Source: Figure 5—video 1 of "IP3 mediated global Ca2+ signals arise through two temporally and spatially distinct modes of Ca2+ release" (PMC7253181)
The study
The authors image calcium released from the endoplasmic reticulum (ER) through IP3 receptors in cultured human cells, and use fluctuation analysis to look for brief, local calcium events (puffs) during cell-wide calcium signals.

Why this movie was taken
It tests the role of ER calcium content. Wild-type HEK293 cells loaded with the calcium dye Cal520 and caged i-IP3 (a slowly degraded IP3 analogue) were treated transiently with CPA, which blocks the SERCA pump, then bathed for 30 min in 2 mM calcium (top row, "replete ER Ca2+") or calcium-free solution (bottom row, "partially depleted ER Ca2+"). A UV flash (arrow "UV" on the traces) releases i-IP3. TIRF imaging near the plasma membrane, about 125 frames per second. Left: fluorescence ratio (ΔF/F0), brighter with more calcium. Middle: SD image, brighter where fluorescence fluctuates rapidly (3–20 Hz band, 160 ms window, shot-noise corrected). Right: ratio (cyan) and SD (yellow) traces, synchronised with the images, 0–30 s axis. Coloured outlines: cell TIRF footprints. Scale bar 10 µm.

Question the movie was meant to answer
How do the overall calcium level and the local fluctuations behave after i-IP3 release, and does either depend on ER calcium content?

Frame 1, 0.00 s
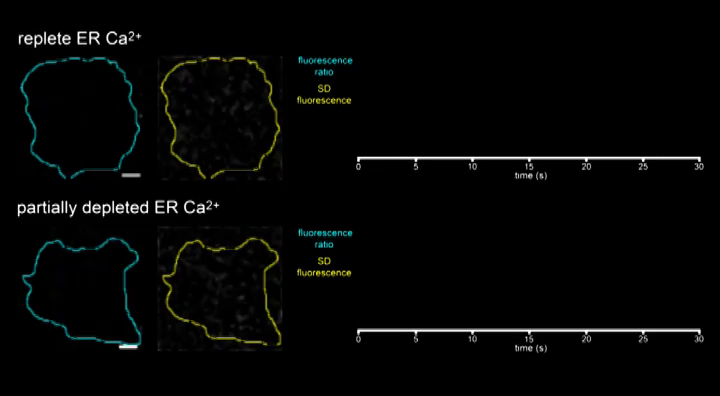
Both HEK293 cells are at rest, with their IP3 receptors essentially closed. Normally, SERCA pumps load the ER with calcium, holding it far above the level in the cytosol. When IP3 binds the receptors, clustered in the ER membrane, they become sensitive to cytosolic calcium, so one channel's opening can recruit its neighbours. A cluster then fires a brief, local puff, and release across many sites can raise calcium through the whole cell. Pumps and mitochondria remove it again.

The UV flash will supply i-IP3 to both cells, which differ in how much calcium their ER should hold: one store was allowed to refill after SERCA block, while the other was kept in calcium-free solution. Cal520 will report the overall calcium rise, and the SD signal will report rapid, puff-like flicker near the plasma membrane. This tests whether store content shapes either one.

For now, the ratio is dark in both footprints, meaning no change from each cell's own baseline rather than no calcium. The SD image holds only a faint mottle, similar in both cells and probably residual noise, so no puffs are evident. The store difference is not visible here; resting cytosolic fluorescence does not reveal ER content.

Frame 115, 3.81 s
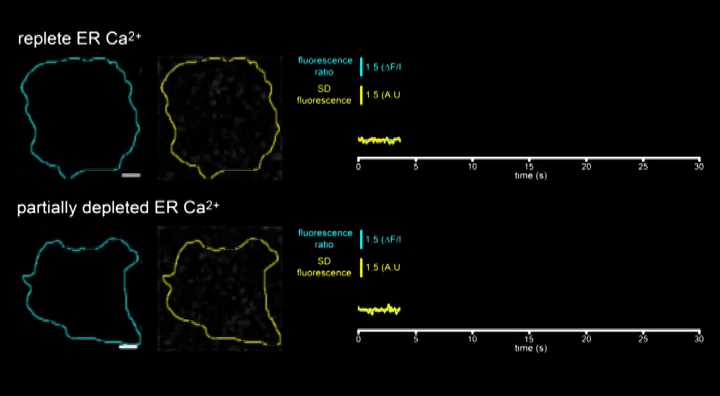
Both cells stay at rest. No UV mark has appeared on the traces, so i-IP3 is presumably still caged and the IP3 receptors have little reason to open. Over nearly four seconds the ratio traces run flat in both cells, so any resting leak of calcium from the ER is being matched by pumping back into the store or out of the cell.

The SD traces are flat too, apart from small jitter. The faint mottle changes its pattern from moment to moment, without a site that keeps lighting up, and some lies outside the footprints. That strengthens the earlier reading that it is residual noise; puffs would be expected to recur at fixed receptor clusters.

The two cells therefore start from similarly quiet baselines, so a later difference in flicker could not be put down to activity already under way. Their stores remain untested until the receptors are opened.

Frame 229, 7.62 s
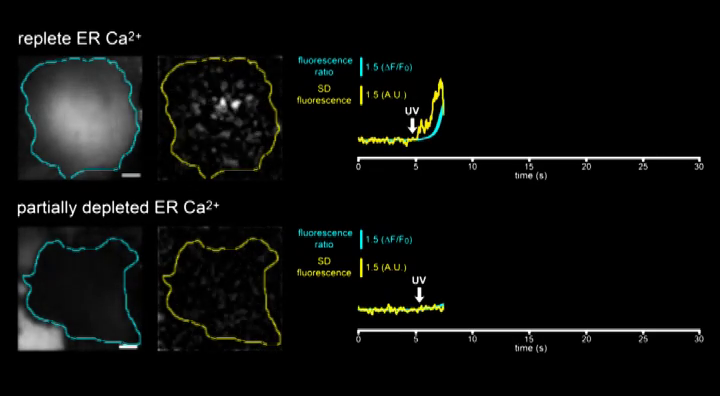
The replete cell has moved from isolated puffs into a cell-wide calcium rise. About half a second after its UV flash, a few separate sites light up in the SD image while the ratio is almost flat, as expected if i-IP3 has primed some receptor clusters to fire. More sites then join in, mostly in the central footprint, and the ratio climbs ever faster, brightening from the centre outward. That acceleration fits calcium-induced recruitment: released calcium probably helps open neighbouring clusters, outpacing removal. Flicker peaks near 7.2 s, when the ratio is just under a third of the way up the display-scaled rise seen so far in brighter cells, and has already lost over 40% by the end, while calcium is climbing at its steepest. The puffs are therefore weakening while release as a whole is not.

The partially depleted cell, flashed slightly later, shows only the first hint of a ratio rise and no clear flicker above noise. A neighbour in its field began rising almost at once and is already near 5 ΔF/F0, with no burst of flicker in the part in view. i-IP3 was therefore probably released there, and the outlined cell's lag looks more like cell-to-cell variation in sensitivity or i-IP3 dose than a property of the low-store dish.

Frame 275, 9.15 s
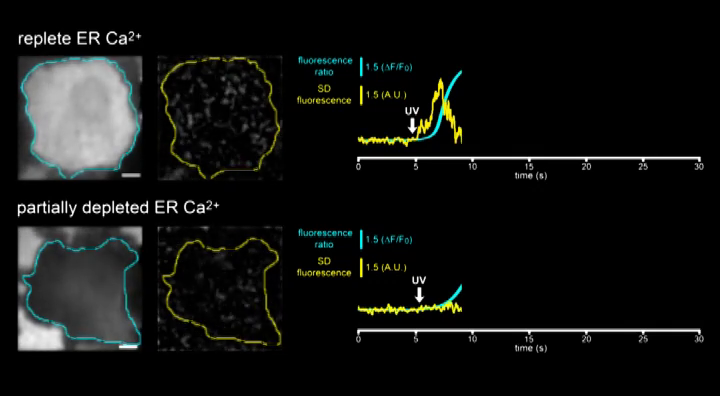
The replete cell's puffs are dying away while its calcium still climbs. A few sites near the cell centre still flare early on, but the SD trace falls almost to baseline within about 1.5 s of its peak, leaving only faint mottle. The ratio keeps rising, though more slowly, so calcium is still entering the cytosol faster than it is removed, probably through steadier or more scattered IP3 receptor openings that produce little flicker. The puffs could be ending because the store is draining, because high cytosolic calcium inhibits the receptors, or because the dye is nearing saturation and hides them.

The partially depleted cell offers a clue: its ratio now rises smoothly and accelerates, reaching about 1.9 ΔF/F0, while SD barely leaves its noise. One small site flares for about a tenth of a second near 8.0 s, followed by a fainter central patch, perhaps a few weak puffs, but the cell's SD rises by less than a tenth of the replete cell's peak. At a similar ratio, the replete cell was flickering at its strongest. High cytosolic calcium or dye saturation therefore cannot easily explain the missing burst here. A low store is more plausible, and the bright neighbours in the same dish also rose without a visible burst, though only parts of them are in view.

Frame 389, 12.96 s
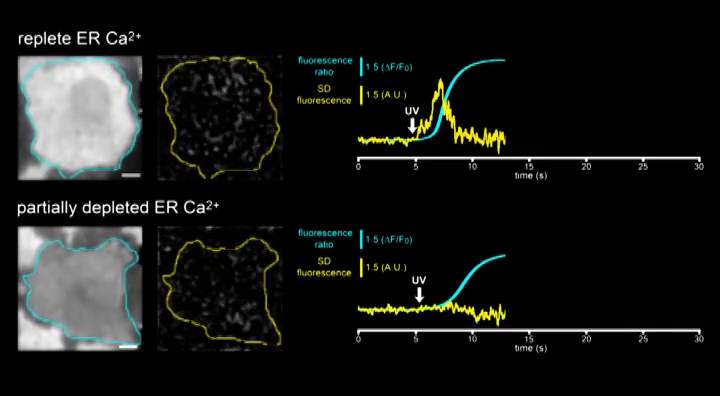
Both cells now approach a calcium plateau, where release into the cytosol is nearly matched by removal. The replete cell's ratio flattens at about 6.4 ΔF/F0 while SD stays noisy, a little above baseline until about 11 s. Brief specks near its centre, strongest around 11.9 s, stand out from the surrounding mottle no more than specks did at rest, so at most a few weak puffs persist. Slowly degraded i-IP3 probably keeps some receptors opening, sustaining the high calcium.

The partially depleted cell completes most of its rise, more slowly and to about 4.3 ΔF/F0, without any SD increase. Its smooth curve strengthens the view that a cell-wide signal does not need a burst of puffs: a low store may still feed diffuse release but not sustain large local events. If its bath is still calcium-free, this calcium must come from internal stores. Neighbours in the same dish crest near 6 to 7 ΔF/F0, as high as the replete cell, so the low-store treatment does not by itself force a small rise, and dye saturation is unlikely at this cell's lower level. SD slips slightly below baseline, most likely noise over-correction in a brighter cell.

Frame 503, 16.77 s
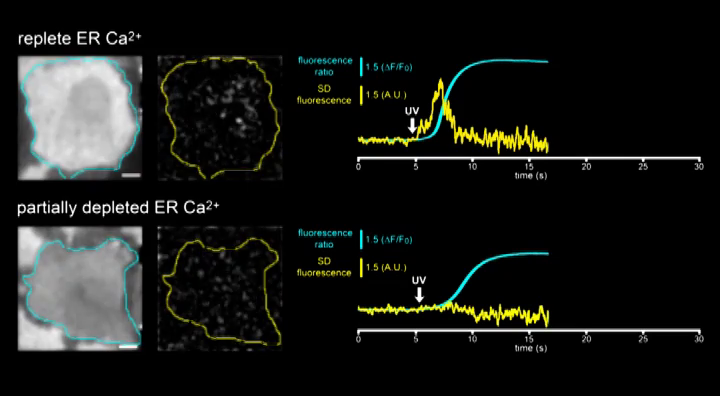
Both cells are now holding high cytosolic calcium, with release and removal almost balanced. The replete cell crests at about 13 s and then slips by 1 to 3%, so removal may just be overtaking supply, although slow dye bleaching could cause so small a drop. The partially depleted cell levels off two to three seconds later, at about 4.5 ΔF/F0.

CPA was applied only transiently, so SERCA has probably recovered. Such a slow fall then suggests that i-IP3 keeps IP3 receptors leaking calcium about as fast as it is pumped back. Entry across the plasma membrane could contribute, though not in the depleted cell if its bath is still calcium-free. Its brighter neighbours have already slipped by about 5 to 9% from crests near 12 to 13 s, whereas the replete cell's neighbours have only just crested.

Neither cell resumes puffing as its rise ends, and SD stays noisy around or below baseline. A few brighter specks near the replete cell's centre at the end do not lift the SD trace and are no stronger than several earlier ones, so they are probably noise.

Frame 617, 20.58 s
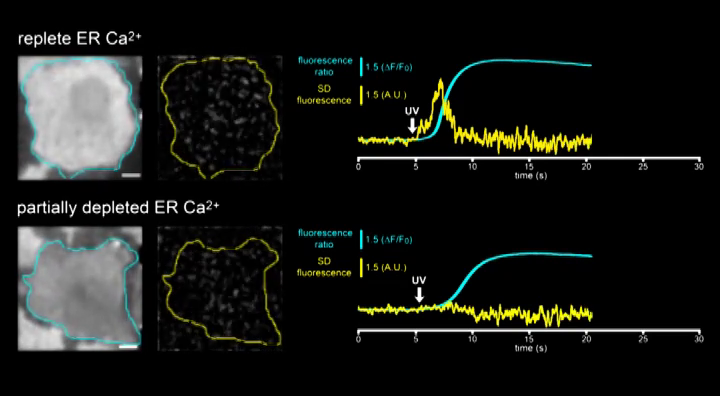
Both cells have passed their peaks, and removal now slightly outpaces calcium supply. The replete cell's ratio has slipped by roughly 6 to 7% from its crest. The depleted cell, level until about 17 s, now dips by around 5%. Both fade at about 1% per second, which dye bleaching could partly explain. Bleaching alone fits poorly, however, because neighbours in the replete field fade at only about 0.3 to 0.6% per second while those in the depleted field lose 1.5 to 2.3% per second. If the fall is real, pumps are clearing calcium only slowly against continued leak through i-IP3-bound receptors, or calcium is leaving the cell and the stores are running down.

Puffing does not return in either cell. A brief brightening near 19.9 s appears in both cells without lifting either SD trace, and soon gives way to shifting mottle, so it reads as noise. So small a fall in calcium would do little to relieve receptor inhibition, so continued silence cannot separate that from store depletion in the replete cell.

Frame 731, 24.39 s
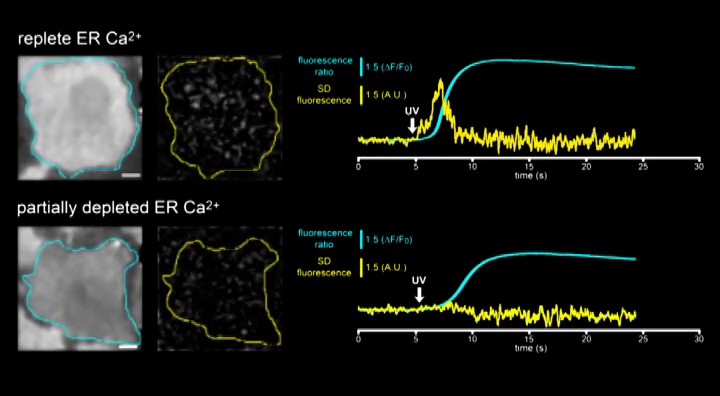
The two cells' calcium losses begin to diverge. Each ratio is now roughly 10% below its own crest, but they arrive there differently: the replete cell's fall slows from over 1% to about half a percent per second, while the partially depleted cell's keeps going at about 1.3% per second. Neither shows the faster drop expected if release had stopped while pumps kept working. i-IP3 therefore probably still holds some receptors open, so that calcium cycles between ER and cytosol with a small net loss, a loss that is shrinking in the replete cell. Bleaching could add to both slopes but would not by itself make them diverge. Cal520 responds less steeply at high calcium, so the true fall in the replete cell could be larger than it looks.

Neither cell resumes sustained puffing. One site near the replete cell's edge brightens at about 21.9 s for roughly a tenth of a second, the length of the SD window, without a clear rise in the SD trace. It stands out more than other late specks and could be a lone puff, but a single flash cannot establish that. The replete cell's puff burst lasted about three seconds, yet its calcium has stayed high for some fifteen seconds since, so maintaining the signal does not require detectable flicker.

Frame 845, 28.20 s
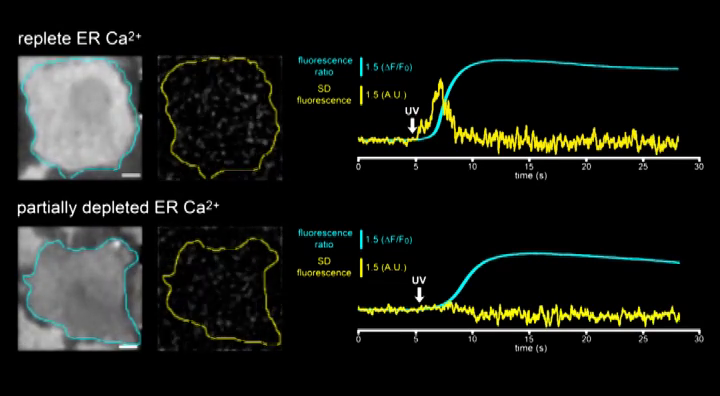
The two cells' calcium levels now separate clearly. The replete cell's fall has almost stopped, its ratio holding about 11% below its crest, while the partially depleted cell loses calcium at about 1.6% per second and is now roughly 15 to 16% below its own. The split is not confined to these two cells: neighbours in the depleted field have lost 23 to 35% from their crests, those in the replete field only about 5%. That makes bleaching as a shared cause unlikely and points to something that differs between the dishes. In the replete cell, supply probably again nearly matches removal: i-IP3 keeps receptors leaking, and store-operated entry, which opens plasma-membrane channels when the ER empties, could add calcium if its bath still contains it. The depleted cell would lack that source in calcium-free solution, so calcium pumped out would not be replaced. Dye compression at high calcium could also flatten the replete curve.

Neither cell resumes puffing: the mottle keeps shifting without a recurring site, and SD stays noisy at or below baseline. In this pair, both cells sustain high calcium without detectable flicker, whereas only the replete cell produced a puff burst, during its rise.

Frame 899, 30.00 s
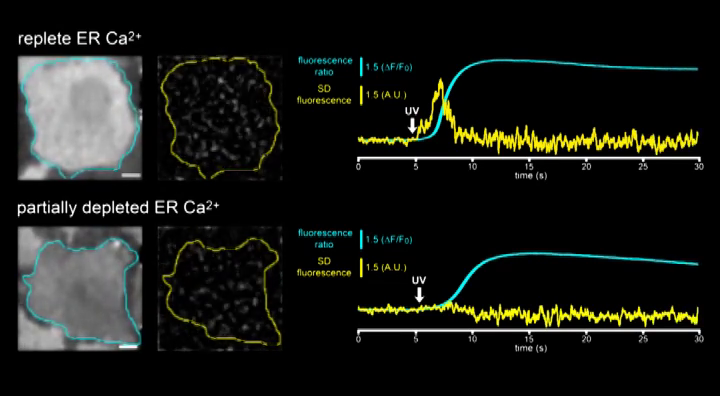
Both cells end the recording with cytosolic calcium still high and no return of puffing. The replete cell's ratio stays nearly flat, 10 to 12% below its crest, so supply still almost balances removal. The partially depleted cell keeps losing calcium, to roughly 18 to 20% below its crest, and its neighbours fall at least as fast, which strengthens the view that losses in that dish are not being fully replaced. SD stays within its earlier noise in both cells.

Taken together, the replete cell puffed only early in its rise and then kept filling its cytosol with little flicker, while the depleted cell made a slower, smaller rise with no puff burst. The overall signal and the puffs can therefore separate. Falling ER calcium may end puffing, perhaps because each open channel passes too little calcium to recruit its neighbours, while more diffuse release continues. In other work a full ER inhibits IP3 receptors from its luminal side (PMC7259957), so loss of flux would have to outweigh that relief. Neighbours in the depleted dish rose as fast and as high as the replete cell, so the slower, smaller rise is not a fixed result of the treatment. Store content was not measured, and with one outlined cell per condition, differences in i-IP3 dose or sensitivity remain possible.

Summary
IP3 receptors sit in clusters on the ER. With IP3 bound, calcium from one open channel can recruit its neighbours, producing a puff, while pumps oppose the release. Both cells rest until their UV flashes, at about 4.7 s (replete) and 5.4 s (partially depleted). The replete cell's puffs start about half a second after its flash, while the ratio is nearly flat. Flicker peaks near 7.2 s, when the ratio has reached just under a third of its eventual crest, and is almost back to baseline by about 9 s. Calcium keeps climbing to about 6.4 ΔF/F0 by 13 s. The depleted cell rises more slowly and smoothly, to about 4.5 ΔF/F0 near 15 to 16 s, with one or two faint flares near 8 s but no puff burst. By 30 s the ratios have slipped about 10–12% and 18–20% below their crests, and flicker has not returned. Continued, less synchronised IP3 receptor opening probably carries most of the release, with puffing limited to early in the rise when the store is full.

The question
After i-IP3 release, overall calcium rises and stays high, while local fluctuations are confined to the early rise and form a burst only in the replete cell (7.62 s, against 16.77–30.00 s). The separation of the two signals is clear within this pair. Dependence on ER content is answered only partly. The missing burst is the firmer difference: the depleted cell lacks it even at modest ratios, which argues against high calcium or dye saturation alone, and neighbours in its dish also show none where they are in view. A weak stimulus is also an unlikely explanation, because a slow-rising cell in another movie of this study (Figure 2—video 2) reached a similar ratio, about 4.3 ΔF/F0, with flicker throughout. The slower, smaller rise is less firmly tied to the store, since those neighbours rose to about 5.6–7 ΔF/F0 at least about as steeply as the replete cell. However, each condition is one outlined cell, and store content and i-IP3 dose were not measured.

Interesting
1. The replete cell's strongest puff sites coincide with a central oval that stays dimmer than its surroundings from about 8.5 s on; at the burst's peak, flicker there is about three times that just outside. The ratio is brightest just beside it. This could be the nuclear region, with responsive clusters near it but less release-filled cytosol beneath. Confident in the overlap, low confidence in the explanation. Test: map puff sites against nuclear, ER and tagged IP3 receptor markers.

2. At 7.62 s a neighbour of the depleted cell is near 5 ΔF/F0 while the outlined cell is at about 0.5, and that neighbour's fast, large rise shows no burst. Sensitivity, caged i-IP3 loading or remaining store may vary within one dish, yet flicker stays low. Confident in the difference, not the cause; neighbours are only partly in view. Test: record many whole cells with graded flashes, then measure each store with an ER calcium sensor or ionophore.

3. The replete cell's decline slows from about 22 s and nearly stops by 28 s, while the depleted cell's continues. Neighbours agree: about 5% lost by 30 s in the replete field, 26–38% in the depleted field. A difference between the dishes, such as calcium entry in the first, is therefore more likely than bleaching. Moderate confidence in a dish difference, low in its cause, since the recording bath is not stated and dye nonlinearity also shapes these curves. Test: remove external calcium or block store-operated entry during the plateau, using a low-affinity dye and bleaching controls.

